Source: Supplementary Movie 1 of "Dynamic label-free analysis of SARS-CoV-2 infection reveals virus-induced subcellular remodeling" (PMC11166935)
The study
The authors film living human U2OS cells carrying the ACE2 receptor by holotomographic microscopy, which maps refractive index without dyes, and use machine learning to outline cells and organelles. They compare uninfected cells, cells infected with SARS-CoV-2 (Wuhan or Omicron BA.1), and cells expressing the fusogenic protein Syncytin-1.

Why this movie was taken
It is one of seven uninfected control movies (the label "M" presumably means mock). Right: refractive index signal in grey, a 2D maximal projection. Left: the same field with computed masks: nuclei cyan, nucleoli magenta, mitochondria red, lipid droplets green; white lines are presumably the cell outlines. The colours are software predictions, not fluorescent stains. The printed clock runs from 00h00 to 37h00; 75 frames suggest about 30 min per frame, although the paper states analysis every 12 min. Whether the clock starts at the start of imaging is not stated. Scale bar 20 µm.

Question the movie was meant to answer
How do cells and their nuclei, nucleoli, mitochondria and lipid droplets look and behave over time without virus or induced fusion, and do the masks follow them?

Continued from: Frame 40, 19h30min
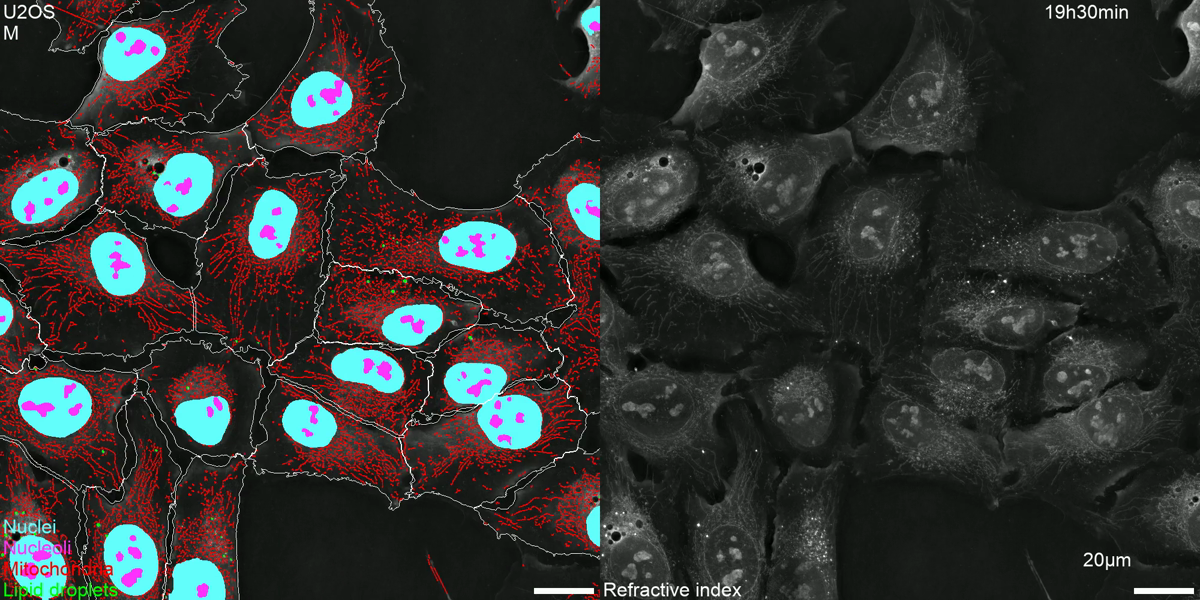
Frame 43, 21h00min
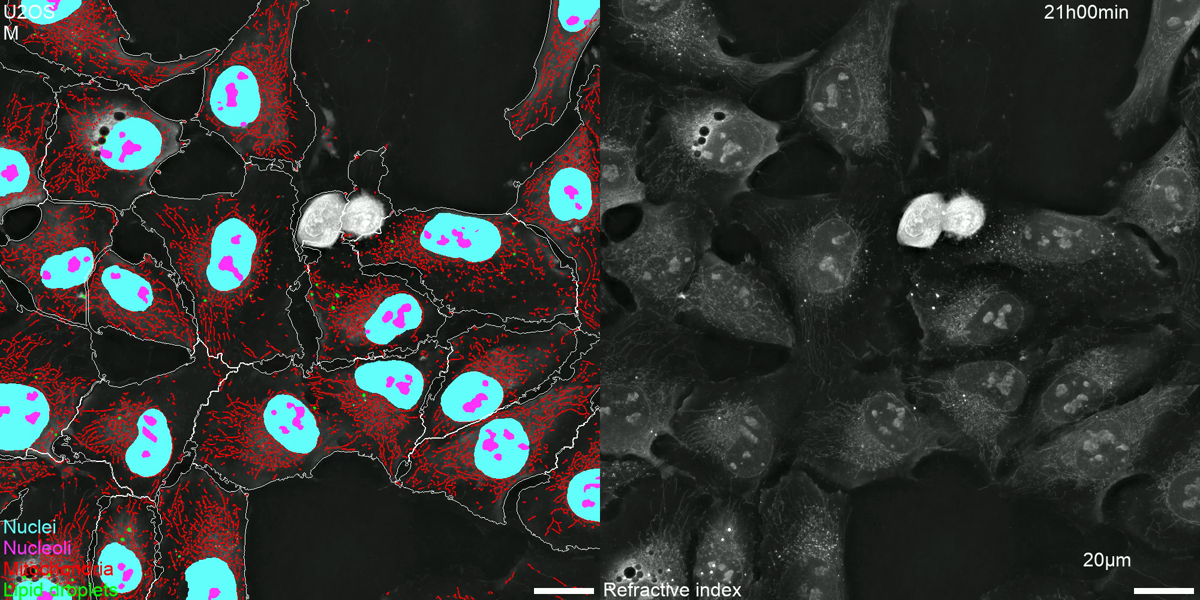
Three cells divide nearly together, which opens gaps for their neighbours to fill. The left cell draws in by 20h00, thickening and widening the hole beside it. By 20h30 it is a compact, granular polygon whose nuclear edge and nucleoli are hard to make out by refractive index, as prophase would predict. At 21h00 two flat cells with a straight border lie there, each nucleus about half the parent's size, so they are probably daughters; no rounded stage was caught.

At the lower edge, a cell that is flat at 20h00 is dense and drawn up at 20h30, crossed by a granular band that is probably its metaphase plate; the masks label it partly as nucleolus. By 21h00 a small flat cell with a nucleus and nucleoli lies there, probably a daughter whose sister is out of view.

The fan-shaped upper cell is flat, with clear nucleoli, at 20h30. By 21h00 it is gone, leaving faint remnants, and two joined high-index spheres sit at the group's edge nearby. Cleavage is likeliest, but apoptosis or a drifting cell pair remains possible until they respread. These steps outpace the earlier divisions, but flat neighbours' nuclei moved only their usual 4 µm or so, so nothing in their movement suggests missing time.

At right, the two nuclei whose masks touched are now separate, supporting crowding over fusion.

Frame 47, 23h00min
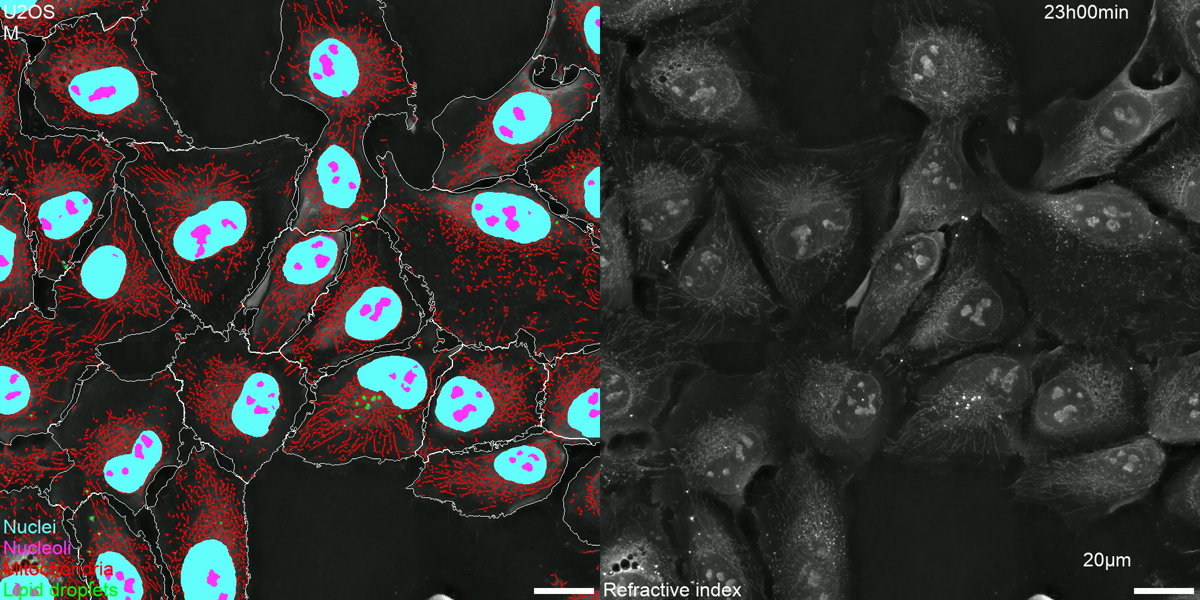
The two joined spheres were indeed a dividing cell: by 21h30 they have flattened into two narrow, high-index daughters side by side, each with visible nucleoli, which rules out apoptosis. The daughters slide past each other along their shared border and end with nuclei about 30 µm apart under separate outlines. Cytokinesis therefore gives two cells that touch, with no sign of a shared cytoplasm. The nuclear mask misses one daughter at 21h30 and the other at 22h00, probably because they are still thick.

Another cell at the right edge probably divides too. A sphere at 21h30 becomes two bodies by 22h00, and flat single-nucleus cells lie there by 22h30, although the field edge hides part of this.

The upper cell crawls about 30 µm away from its vacuole-bearing neighbour, trailing a tail thread gone by 22h00. That neighbour's vacuoles shrink again by 23h00. Lipid droplets cluster more clearly beside one nucleus, through gathering or new storage. The left daughter's lost nucleolar mask is a miss, since its nucleoli remain visible.

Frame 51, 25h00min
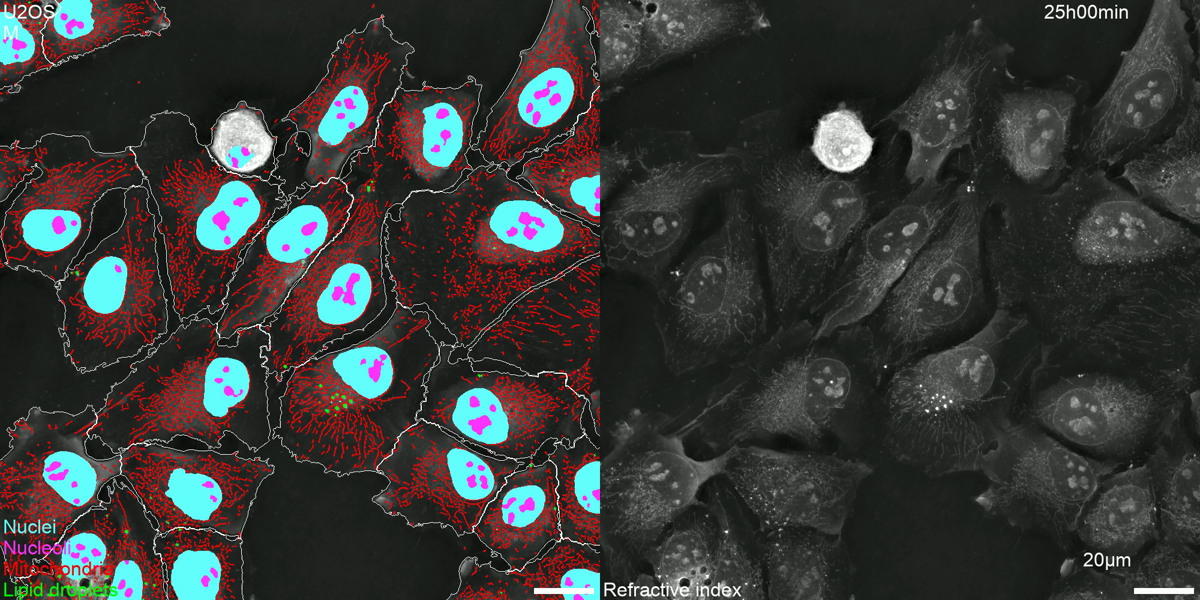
Division comes in a wave: three cells divide and a fourth probably does, so this presumably uninfected population is still proliferating and still makes single-nucleus cells. At the lower edge, a flat cell is a sphere by 23h30, crossed by a band that is probably its metaphase plate. Its daughters separate across that band by 24h00 and are flat, each with a nucleus, by 24h30. At lower right, a cell is caught in anaphase or telophase at 23h30: two dense lobes joined at a furrow each hold a bright plate, almost certainly segregated chromosomes, which the masks partly call nucleolus. One daughter is flat by 24h00 while the other is still dense. The upper-left cell, most likely the long-tracked vacuole bearer, rounds by 23h30; at 24h00 one of its two spheres still holds a low-index vacuole, and that daughter keeps it as both respread. The vacuole therefore did not prevent division and went mainly to one daughter. A second vacuolated cell, at the lower edge, also becomes dense, rounds and reappears smaller, probably the fourth division.

The uppermost cell is gone at 24h00, leaving thin remnants, and a sphere about 20 µm across sits nearby, probably that cell rounded up. It carries a small cap at 24h30 and is still uncleaved at 25h00, when a paler patch inside it holds dense round bodies, more like a nucleus with nucleoli than a metaphase plate. It may be leaving mitosis without spreading, though apoptosis remains possible. Its neighbour crawls about 20 µm into the vacated space. That neighbour shares an outline with the cell below at 24h00 but separates by 24h30, without evident fusion.

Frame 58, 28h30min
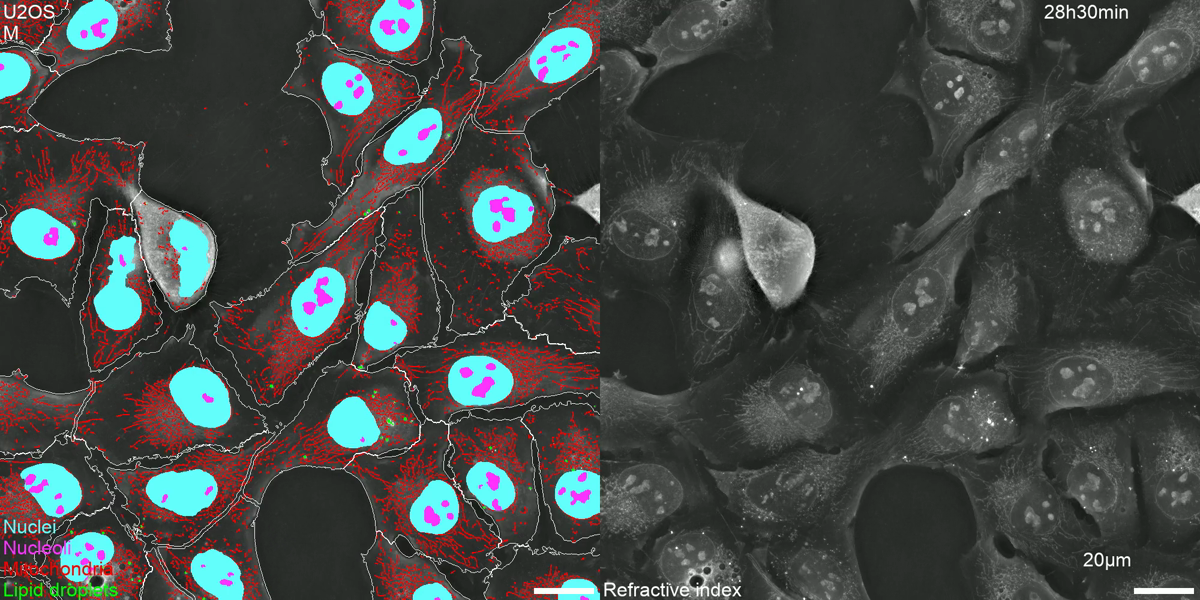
The cell carrying the lipid-droplet cluster divides and passes most of its visible droplets to one daughter. At 26h00–26h30 the droplets already lie on one side of its nucleus as it narrows and its nucleoli become indistinct. By 27h00 it is two dense, tapered bodies joined by a thin bridge, each with a bright cap facing the bridge, probably chromatin; each is respreading with a small nucleus and nucleoli by 27h30, and their nuclei then go from about 16 to 33 µm apart. The lower daughter, formed on the droplets' side, keeps nearly all of them, as expected if droplets are carried with the cytoplasm rather than counted out evenly.

The sphere stays rounded against its flat neighbour. At 25h30 it holds two paler domains, each with dense round bodies, like two nuclei with nucleoli. It could be two daughters piled together, or one binucleate cell, that left mitosis without spreading. It pushes out a ragged lobe at 26h00–26h30, is a smooth ball of about 16 µm at 27h00 (about 20 µm earlier), swells slightly by 27h30, and is ragged and partly out of focus at 28h00. Such blebbing would also fit apoptosis, so its fate is undecided. A blurred round body on a neighbour at 28h30 is probably the same object above the focal range, falsely masked as part of that cell's nucleus; its size there cannot be trusted.

The flat cell beneath it contracts within the last half hour, most simply into the dense teardrop still tethered by a tail; mitotic entry, detachment or injury are all possible. The spindle cell crawls about 50 µm away, widening the gap.

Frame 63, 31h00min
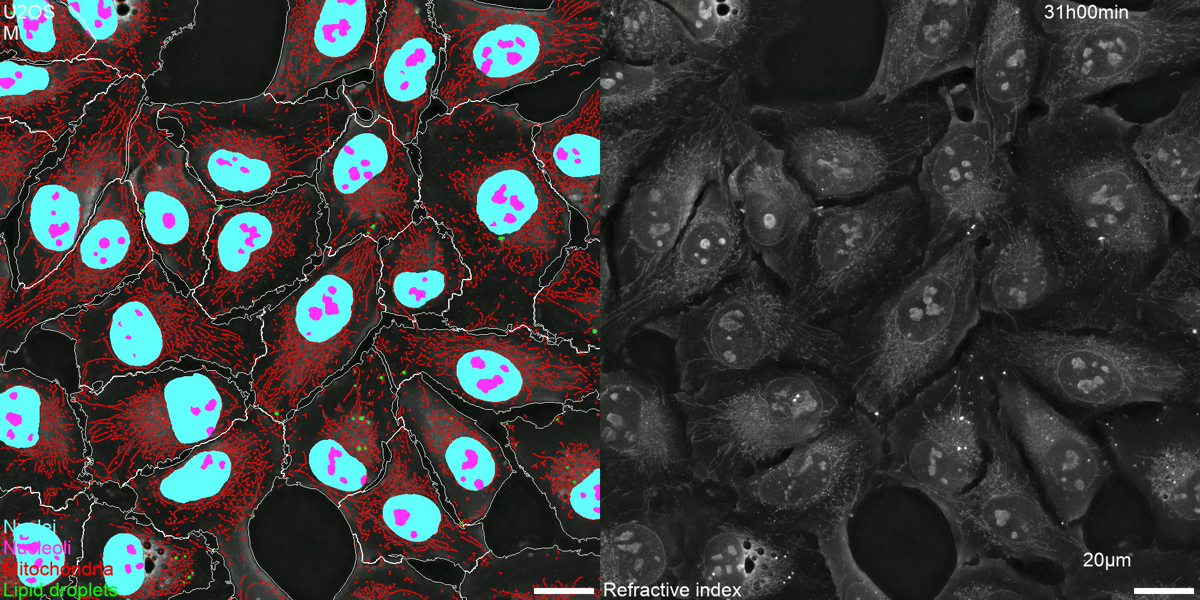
The dense teardrop was probably entering mitosis. By 29h00 two high-index lobes are spreading beside a bright sphere, and by 29h30 two flat cells, each with a nucleus and nucleoli, occupy the gap. They spread with the neighbouring lamellae to close most of the space left by rounding.

The sphere, about 17 µm across at 29h00 and most simply the same rounded body as before, is replaced at 29h30 by a dense elongated cell or tight pair already containing two nuclei, each with compact nucleoli; by 30h00 these lie in two small separate cells. It was therefore most likely alive, and its nuclei had divided before it spread. Its daughters may have stayed rounded together on top of their neighbour, probably for want of free substrate, until the teardrop's division opened some; late cytokinesis of a binucleate cell is the alternative. Fusion is not needed to explain the two nuclei, because the nearby flat cells kept theirs.

The droplet-bearing cell thickens at 29h30 and respreads by 30h00 with a visible nucleolus and its droplets, probably reversible contraction. At the right edge, a dense, tailed cell flattens by 29h30 and shows a small nucleus with many nucleoli, possibly a new daughter. Crowded cells keep separate outlines, with no evident fusion.

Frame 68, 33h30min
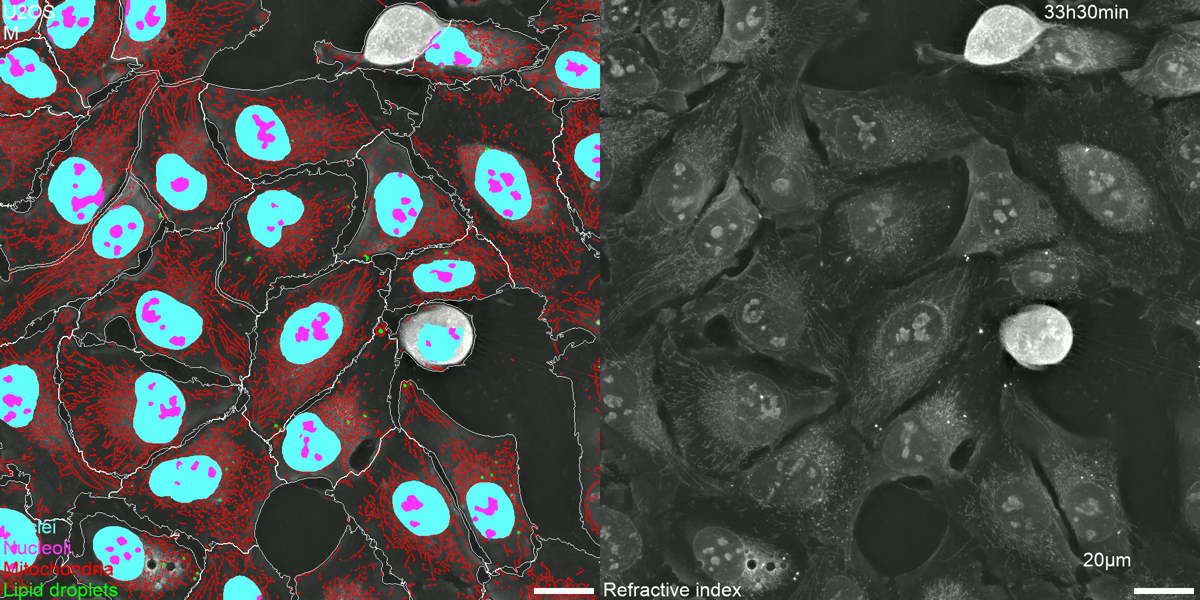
The population is still proliferating late in the movie. The elongated cell right of centre is flat with clear nucleoli at 33h00; by 33h30 a sphere about 24 µm across replaces it, some 20 µm from its former nucleus, with an almost bare gap behind. It has most likely rounded for mitosis, though it has not yet cleaved and apoptosis is not excluded. The nuclear mask inside is doubtful, as in earlier rounded cells.

A dense cell reaching the upper-right edge at 32h00 becomes two joined spheres by 32h30. By 33h30 a flattening cell with a single nucleus lies there, probably a daughter, with its sister out of view. The dense, tailed body at the upper edge is probably the cell that was flat there at 33h00, now rounding over its neighbour; that overlap is not evidence of fusion.

At lower right, a cell narrows into a dense spindle by 32h30 and respreads by 33h30 with one nucleus and nucleoli, so this was reversible contraction, probably after losing contacts beside the widening gap.

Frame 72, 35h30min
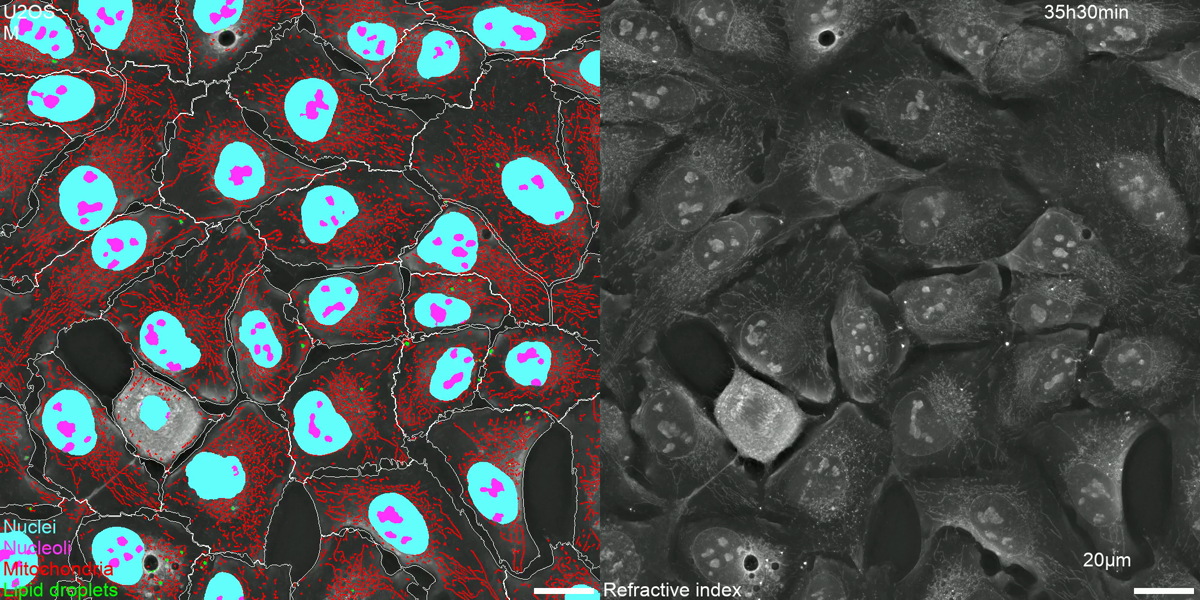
Three cells complete mitosis almost in step, so the uninfected culture is still proliferating and packing its space with single-nucleus cells. The sphere beside the gap is two dense bodies joined by a narrow bridge at 34h00, ruling out simple apoptotic rounding; by 34h30 its daughters are flat and fill much of the bare space. The dense upper body also cleaves by 34h00. Its daughters flatten unevenly, one by 34h30 and the other by 35h00, and the overlapped neighbour keeps its own nucleus, supporting overlap rather than fusion.

A central cell gives the clearest sequence: a smooth dense ovoid at 34h00, two joined daughters at 34h30, and respreading cells with nucleoli at 35h00. Its full nuclear and nucleolar masks at 34h00 are either late prophase or false.

At lower left, a flat cell draws into a dense polygon by 35h30, leaving thin fibres and an open gap, probably mitotic entry though contraction is possible. A vacuole in an upper cell grows from 34h30 to 35h30, probably by fluid uptake or vesicle fusion.

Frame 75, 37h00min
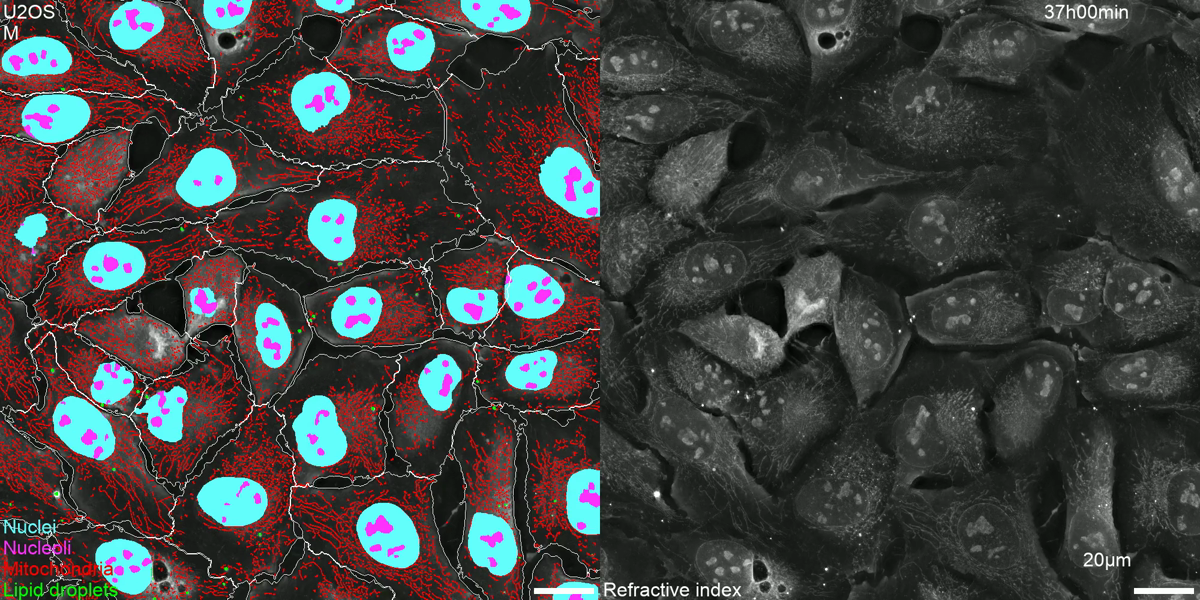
The uninfected culture is still dividing at its last time point, with three cells at successive stages. The dense polygon was indeed in mitosis: by 36h00 two smaller, flattening cells with small nuclei occupy its place, and nucleoli are masked in both by 36h30. At upper left, a flat cell becomes a dense ovoid crossed by a bright band at 36h30, probably its metaphase plate. The masks call this band nucleolus, although condensed chromosomes are likelier. By 37h00 a smaller dense cell and a flatter one lie there, probably daughters. Near the centre, a flat cell has lost clear nucleoli by 36h30, as late prophase would predict; at 37h00 two angular bodies replace it, each with a bright patch, probably segregated chromatin.

Two neighbouring pairs at right each share an outline at 36h30 but regain separate borders by 37h00, so these were probably segmentation misses rather than fusion. Cells spread into the lower-right gap. Crowding and division thus produce close nuclei here without an evident syncytium.

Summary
These presumably uninfected U2OS-ACE2 cells crawl, exchange neighbours and divide, while interphase cells mostly keep one nucleus each. Protruding lamellae and contracting rears, probably actomyosin-driven, move them; threads bridge separating cells (01h00) and long tails vanish on release (04h30). Movement slows strongly: nuclei step a median of about 14 µm per half hour in the first four hours, about 7 µm by 06h00–09h30 and about 4 µm after 20h00. Some cells compact reversibly without dividing (04h00–04h30, 14h30–15h30, 32h30–33h30).

The first clear division runs from rounding (13h00–13h30) through cleavage (14h00) to flattened daughters with small nuclei and visible nucleoli (14h30). Others follow at 16h30–17h30, 20h30–23h00, 23h30–25h00, 27h00–30h00 and 32h00–37h00. Neighbours spread into space left by rounding cells, and daughters reclaim some of it.

The open group (09h30) becomes a nearly continuous sheet (37h00), and masked nuclei rise from 17 to about 29. Division contributes, but cells also cross the field edges, so this is not a growth rate. Thread-like mitochondria and nucleoli persist in flat cells. Masked droplet area stays small and no higher relative to nuclear area at the end than at the start.

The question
The movie answers this partly. It clearly shows control behaviour: motile, dividing cells with nucleoli, mitochondrial threads and few droplets (00h00, 09h30, 37h00), and close nuclei without evident fusion. Shared outlines later separate (01h00–03h00, 36h30–37h00), and clustered nuclei move apart (16h00–17h30). The study's Syncytin-1 movie looks different: more than ten nuclei cluster in one cell and stay. In one of its Wuhan movies, masked droplet area relative to nuclei is far higher and rises about fourfold, whereas a second control stays flat like this one.

Masks follow flat cells well but not perfectly: a visible nucleolus is missed at 09h30. They fail more in thick, overlapping or mitotic cells: a partial nuclear mask in the teardrop and a round body masked as nucleus (28h30), and probable chromosomes masked as nucleolus (20h30, 23h30, 36h30). One field cannot give rates or itself show virus effects, and refractive index alone cannot verify mitochondria or droplets.

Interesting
Large perinuclear vacuoles shrink, collapse and refill over hours (06h00–11h30, 16h00–19h30), pass mainly to one daughter at division (24h00–24h30), and recur at 37h00 and in a second control movie. They could be macropinosomes or swollen endolysosomes exchanging fluid. I am confident of the size changes, but not of their identity. Fluorescent dextran, LAMP1 and Rab5/Rab7 markers, or PIKfyve inhibition could test this.

One rounded cell stays round for about five hours (24h00–29h00), shows two nucleus-like domains by 25h30, and finally yields two flat cells (30h00). Daughters perched on a neighbour may be unable to spread until substrate is freed. Confidence is moderate that it survived, low for the cause. A histone and membrane reporter in full 3D stacks, on open and crowded substrates, would test it.

The slowing comes before nuclei become more numerous (15 at 09h30), and a sparser control field slows similarly. Settling and maturing adhesions after plating, or an effect of imaging, may explain it better than crowding. I am confident of the trend, unsure of the cause. Longer attachment before filming, different densities and a paxillin marker could separate these.

The droplet-rich cell passes most visible droplets to one daughter (27h00–28h30), the one on the side where they already lay, which could give sisters unequal lipid stores. Confidence is low for a general rule. BODIPY volumes in many sister pairs, compared with random partitioning, would test it.

